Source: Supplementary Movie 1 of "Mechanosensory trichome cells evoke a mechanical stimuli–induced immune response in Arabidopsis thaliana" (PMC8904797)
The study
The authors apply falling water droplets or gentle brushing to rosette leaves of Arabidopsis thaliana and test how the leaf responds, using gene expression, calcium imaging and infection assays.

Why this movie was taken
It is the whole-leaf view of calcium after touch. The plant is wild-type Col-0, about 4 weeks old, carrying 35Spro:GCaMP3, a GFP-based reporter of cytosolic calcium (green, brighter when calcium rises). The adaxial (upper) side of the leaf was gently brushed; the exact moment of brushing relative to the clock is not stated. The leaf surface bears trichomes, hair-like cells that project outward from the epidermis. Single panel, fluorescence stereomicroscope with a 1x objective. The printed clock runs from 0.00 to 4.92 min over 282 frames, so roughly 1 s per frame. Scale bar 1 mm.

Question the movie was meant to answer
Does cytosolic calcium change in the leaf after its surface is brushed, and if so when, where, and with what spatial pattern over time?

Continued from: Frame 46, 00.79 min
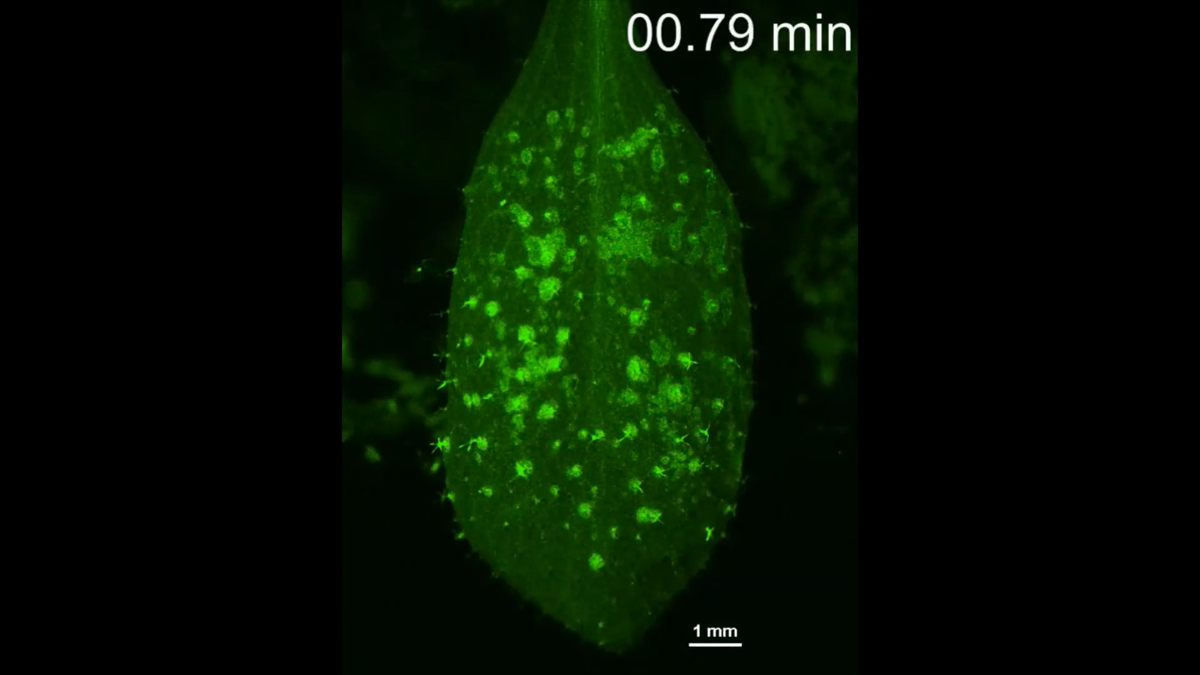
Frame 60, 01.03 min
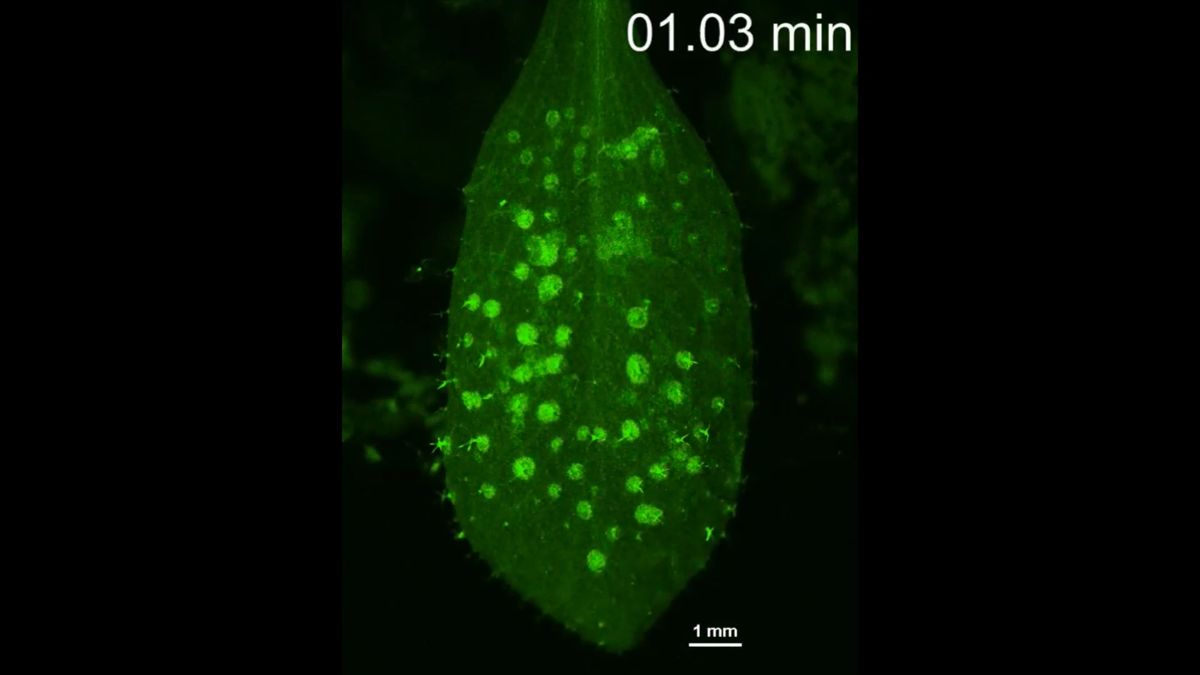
The leaf's calcium response is consolidating around trichomes: over about 14 seconds, the directly pressed epidermis recovers while discs become the main signal. The marginal patch has almost gone, the patch beside the midrib keeps dimming, and many small basal spots and rings fade with little enlargement. In the middle blade, an irregular cluster resolves into separate rounded discs as the cells between them quiet down. This supports two overlapping responses, a brief one to local pressure and a longer one centred on trichomes.

Many discs now reach about 0.4 mm across, but their edges advance at only about 2 to 4 µm/s, typically 2.5. The relay is therefore slowing, as expected if a signal released near the trichome base becomes diluted or is cleared as it spreads. A few discs have dim centres, probably early recovery, though most remain bright throughout. Some marginal trichomes still lack discs, and the midrib and surrounding blade stay low, so the response remains local.

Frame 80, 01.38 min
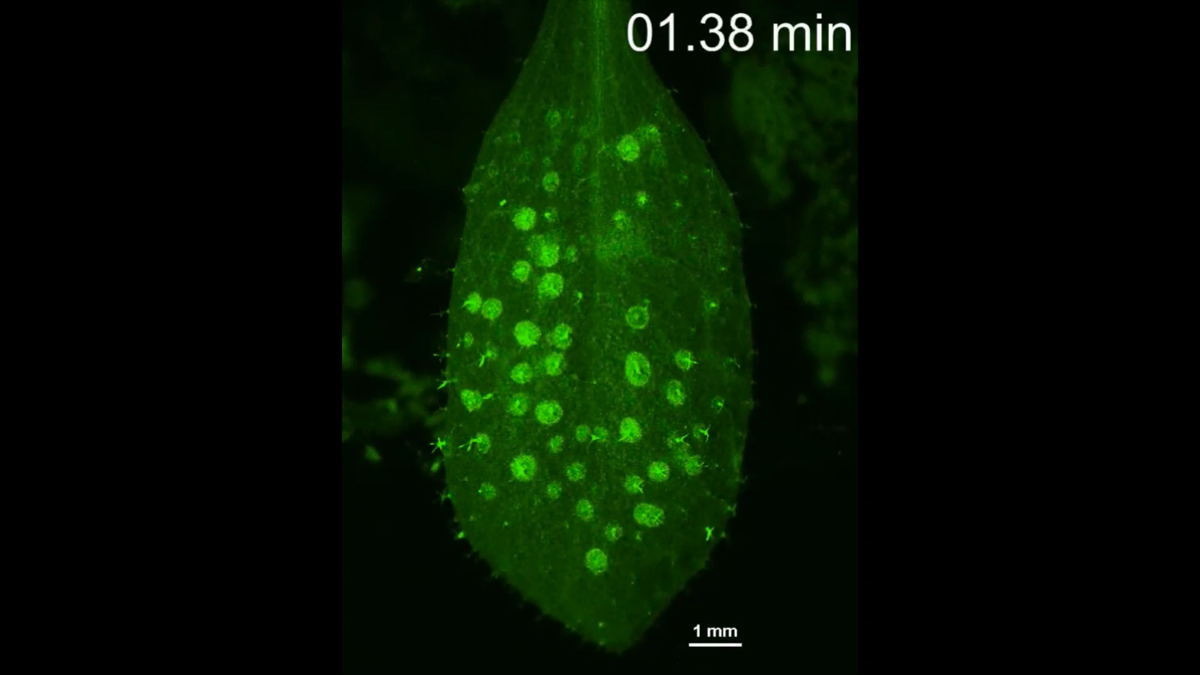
The trichome-centred calcium response keeps spreading ever more slowly, while the patches and small rings of the first seconds keep decaying. Over about 21 seconds nearly every disc still widens, at about 1 to 2 µm/s, roughly half the previous rate, and most now measure 0.3 to 0.5 mm across with rounder edges. Such round limits spanning many irregular pavement cells would fit a diffusing signal that weakens with distance, though cell-to-cell relay remains possible. Two of the widest discs surround the branched trichomes that the brush left displaced, as expected if stronger bending sends more signal.

The irregular basal patch right of the midrib contracts into one rounded disc, and the large spot left of the midrib does much the same. I assigned such patches mainly to direct pressure; some also contained discs, probably trichome-centred.

Small basal rings lose roughly a third to a half of their signal, whereas larger discs stay bright about 50 seconds after brushing, suggesting continued calcium entry or release around strongly stimulated trichomes. Several discs right of the midrib have clearer dim centres, consistent with inside-out recovery. The midrib stays quiet, and the discs remain local.

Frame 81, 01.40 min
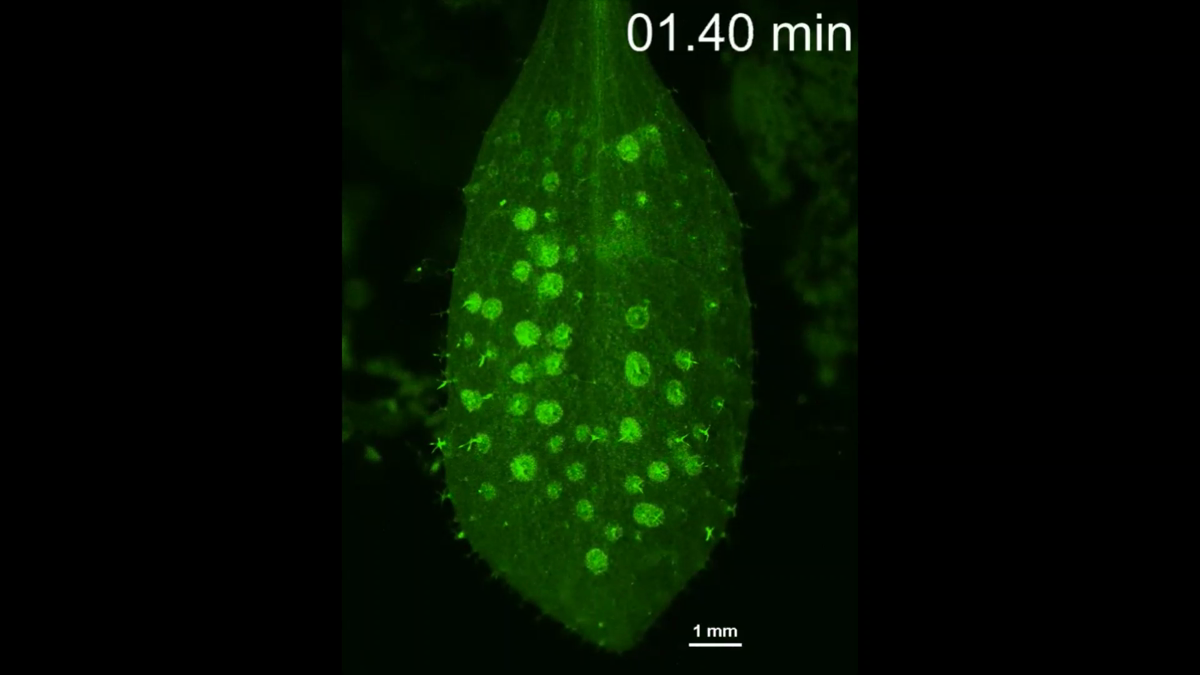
The leaf's calcium response is essentially unchanged over this one second. The discs around trichomes keep their size, brightness and dim centres, and the midrib and the epidermis between discs stay low. At the last rate of about 1 to 2 µm/s, an edge would move too little to resolve here, so this frame cannot tell slow spread from a complete stop. It does show that the discs are not flickering or collapsing: calcium entry or release is nearly balanced by pumping on this timescale, or both are now slow.

Close neighbours, such as the pair near the left margin, remain separate discs although their edges almost touch, and have not set off a shared wave. That fits a signal that weakens with distance from each trichome better than a relay that renews itself at full strength from cell to cell, though a relay that dies out would look the same.

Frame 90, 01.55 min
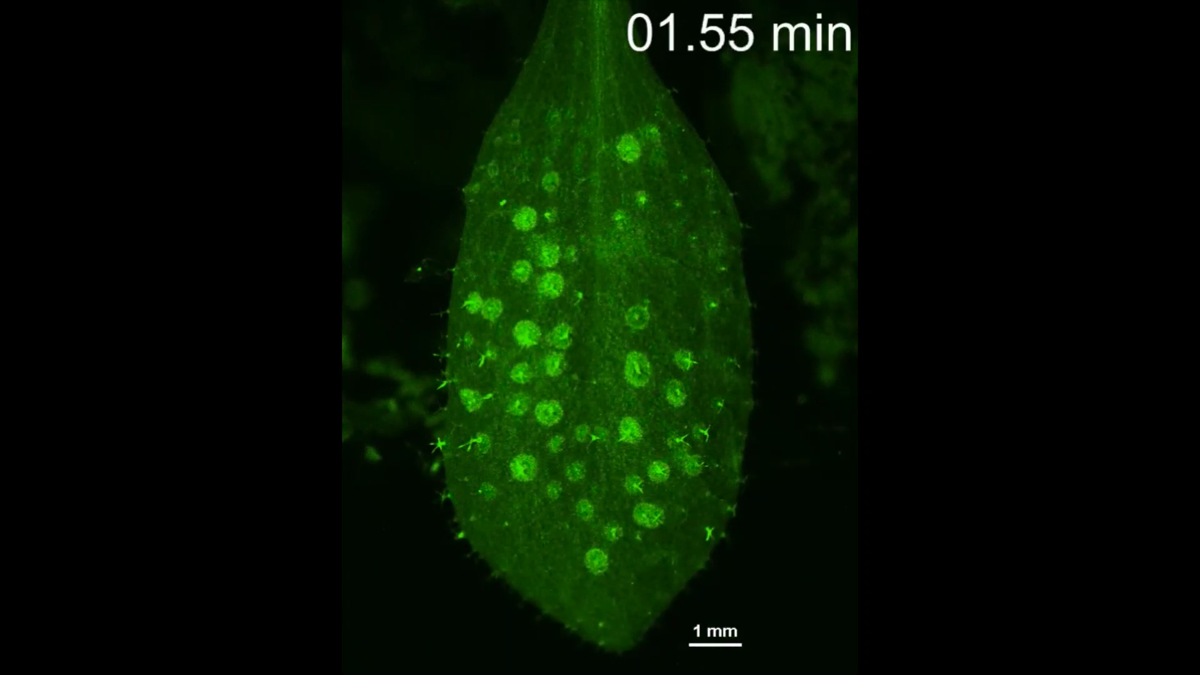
The leaf's trichome-centred response passes from plateau into general, uneven recovery. Over about 9 seconds nearly every disc dims, typically by about a tenth and by up to a fifth or more. The loss does not follow size or strength: the large oval disc right of the midrib falls as fast as many small ones, while some weak discs hold. Pumps are therefore regaining control almost everywhere, at a pace set locally rather than simply by how strongly each trichome was stimulated. Several larger discs still widen at about 1 µm/s, so outward spread is nearly, but not quite, over.

The oval disc keeps a bright streak, probably its trichome, within the dim centre. Inside-out recovery still fits, but the trichome or its raised base could also hide the cells beneath it, so dim centres alone are weaker evidence than I implied.

Near one basal margin, where an early patch had almost faded, the signal creeps up again without any trichome moving. This could be the start of a delayed calcium rise. No new discs appear, and the midrib remains quiet.

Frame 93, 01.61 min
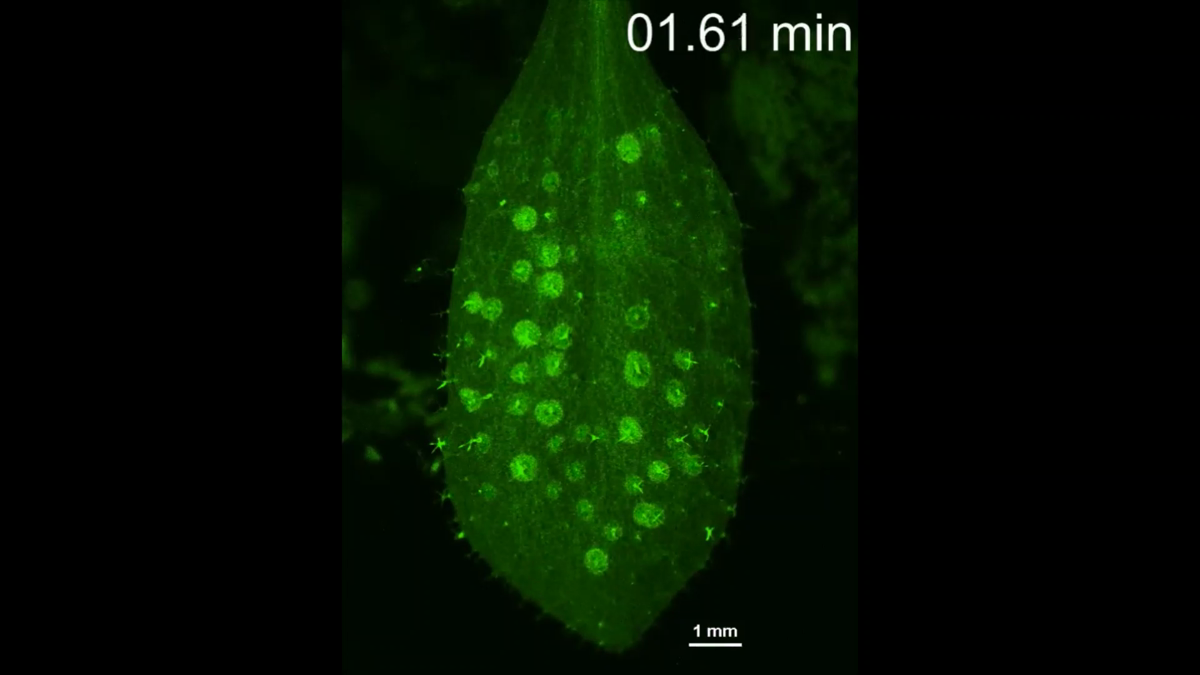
The leaf's trichome-centred response continues its gradual recovery over these roughly 4 seconds. Many discs, large as well as small, lose roughly a further 5 to 15 percent, close to what one step of flicker could add, and they keep their outer limits. No new disc appears, and the midrib stays quiet.

The slowness of the fall is informative. In other work, GCaMP3 releases calcium within about a second or less, so sensor lag cannot explain discs still bright about a minute after brushing. Calcium in these skirt and pavement cells is therefore probably still raised, with continued entry or release only slightly behind the pumps. The trichomes hold their posture, so no new bending is visible, but the two that the brush left displaced have not swung back and could still load their bases. A lingering chemical signal or slowly closing channels could also sustain the response, and the movie cannot distinguish them.

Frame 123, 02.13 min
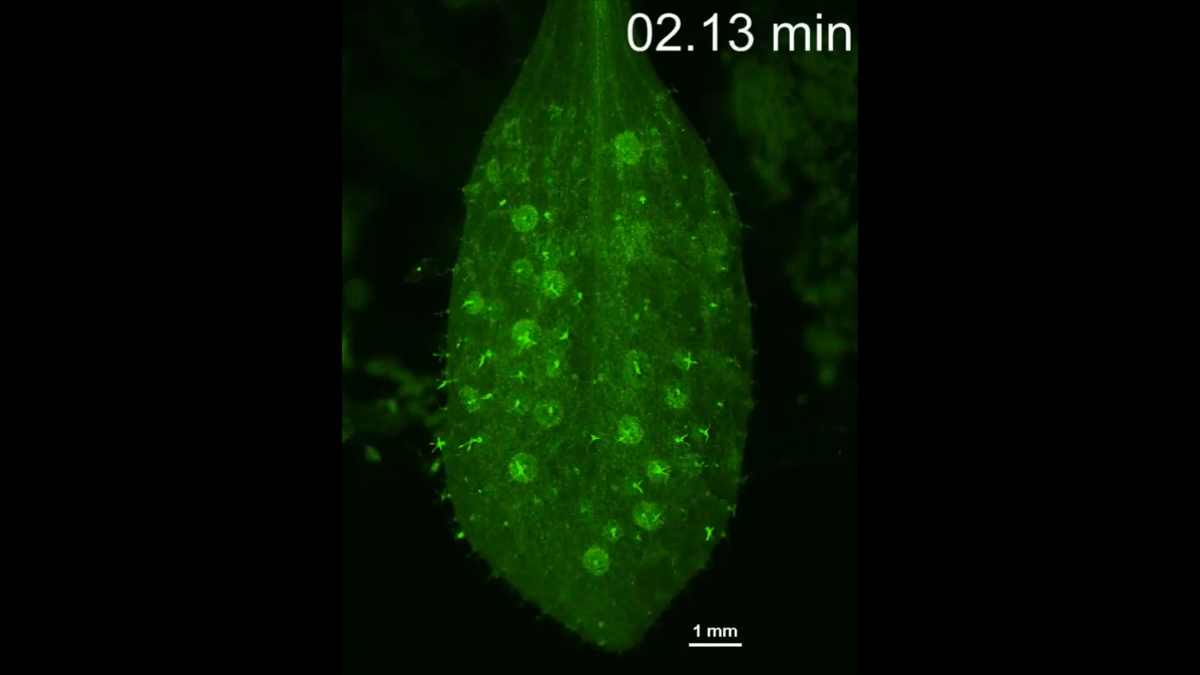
The leaf's trichome-centred response is now clearly recovering, while a second, slower calcium rise emerges between the discs. Over about 31 seconds, cytosolic calcium falls by nearly half around a typical trichome, probably as pumps outpace dwindling entry or release. Many small and mid-sized discs fade almost to background, while the largest dim but persist about 95 seconds after brushing. In the pair near the left margin, one disc nearly vanishes while its neighbour remains, so recovery, like activation, is set locally.

The larger discs fade without shrinking inward. A few still widen at up to about 1 µm/s, and several keep a faint rim around a darker interior, which supports inside-out recovery behind a slow outer edge. Branched trichomes re-emerge with little loss of brightness, strengthening the view that much of their signal is standing.

Meanwhile, broad grainy areas of the basal half brighten: beside the midrib, near one basal margin, and left of the midrib toward the petiole, where faint irregular rings widen. These areas largely overlie cells that responded first and do not centre on single large trichomes, so this is probably a delayed local calcium response.

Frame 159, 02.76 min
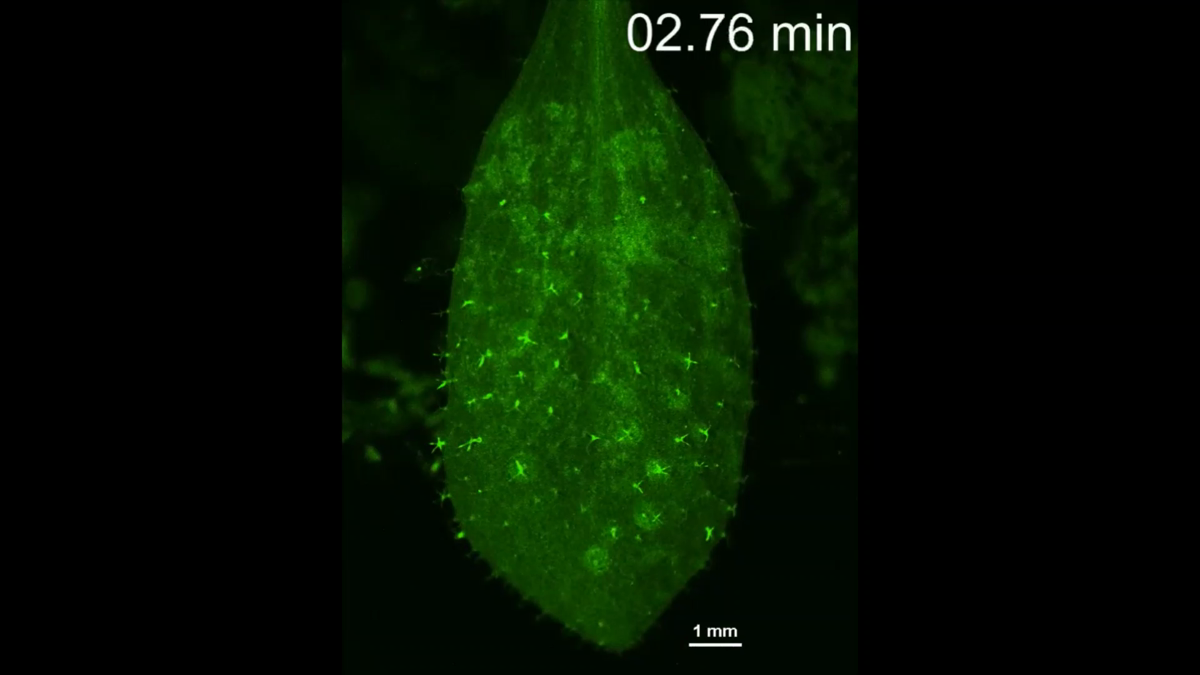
The leaf's slower second calcium phase becomes its main signal as the trichome-centred response ends. Over about 38 seconds, most discs fade and leave their trichomes bright, with only a few weak discs persisting, mainly in the distal half. Trichome posture is unchanged, so renewed bending does not explain what follows.

Meanwhile, cytosolic calcium probably keeps rising in the broad, grainy areas of the basal half, most clearly beside the midrib and in patches nearer the petiole, where the faint rings merge into them; the area near the basal margin is already levelling off. Tissue outside this leaf does not brighten similarly, so a general exposure change is unlikely. The rise builds over more than a minute after contact, too slowly for simple direct gating, yet it largely overlies the cells that responded first. That suggests a delayed local response of loaded tissue, perhaps in mesophyll below the epidermis, though this view cannot resolve cell layers.

No front travels along the midrib, so vein-borne spread remains unshown.

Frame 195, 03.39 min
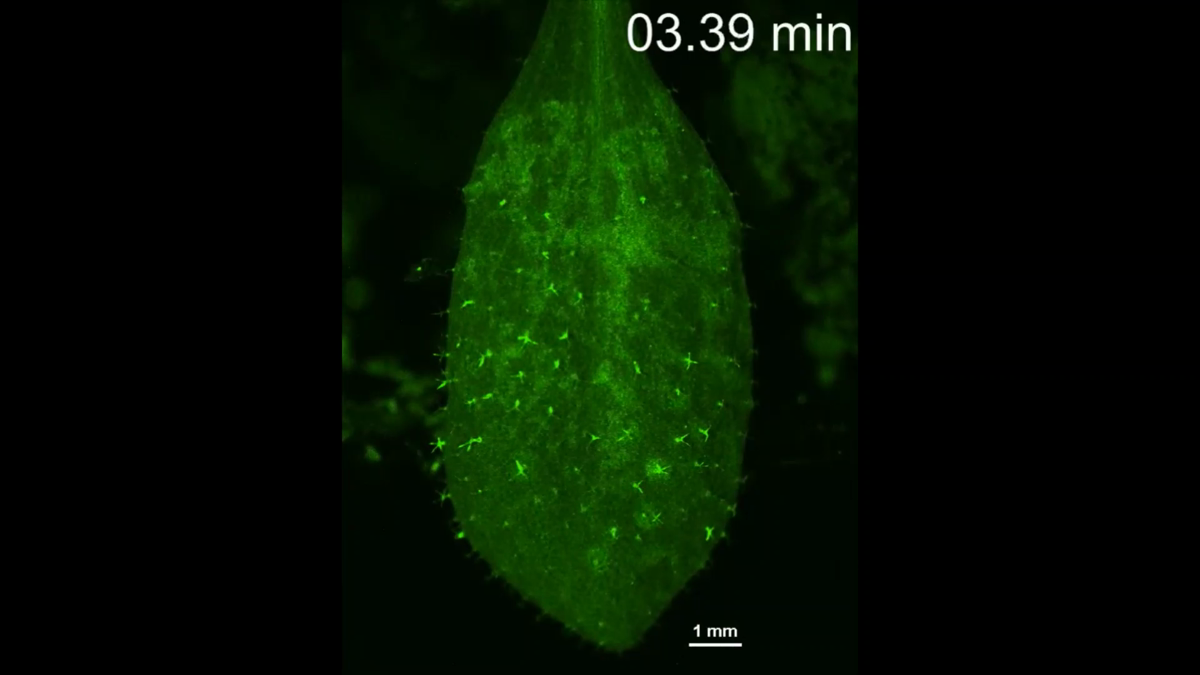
The leaf's slow second calcium phase approaches its plateau in the basal half, while the trichome-centred response is nearly over. Over about 38 seconds, the strip beside the midrib gains most and becomes more continuous, and the grainy patches left of the midrib nearer the petiole brighten slightly and partly merge. The areas that rose earliest, right of the midrib and near the basal margin, no longer rise. This is gradual filling without a sharp moving front, so cells are probably responding locally or to a diffuse signal rather than to one fast wave along the midrib.

Right of the midrib, the bright area stops abruptly beside a darker sector, roughly along a lateral vein. That sector also held few bright cells just after brushing, so uneven loading is enough to explain the edge, although veins that divide the tissue into compartments could contribute. The cell layer remains unresolved.

In the distal half, the remaining discs dim in place, with one still distinct around a branched trichome. Bright trichomes barely change, again showing that their standing signal is separate from the transient around them.

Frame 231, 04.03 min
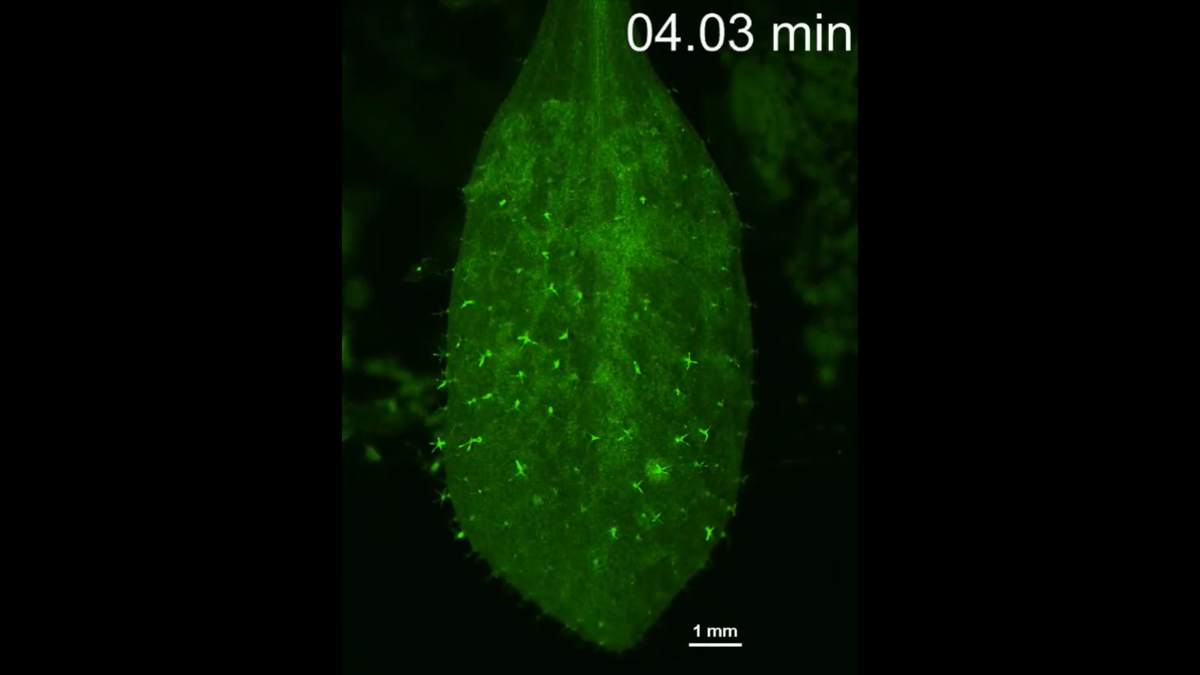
The leaf's slow second calcium phase has levelled off over about 38 seconds: entry or release in the basal half is probably now close to balanced by pumping. The strip beside the midrib and the areas near the petiole keep almost the same outlines and brightness, while the patch right of the midrib and the basal margin dim by a few percent. The midrib itself creeps up slightly along the middle blade, without a travelling front, which may be a weak vascular rise or light from the strip beside it.

The sharp border with the darker sector has not moved. A freely diffusing signal should have blurred or advanced it, so a fixed limit is more likely, either a difference in which cells were loaded or a lateral vein separating tissue compartments.

In the distal half, two faint discs near the tip fade further. The disc around a branched trichome right of the midrib does the opposite: about three and a half minutes after brushing it starts to brighten again and widens slightly, although its trichome does not move. Calcium entry or release is probably resuming in its skirt and pavement cells, while neighbouring discs stay quiet.

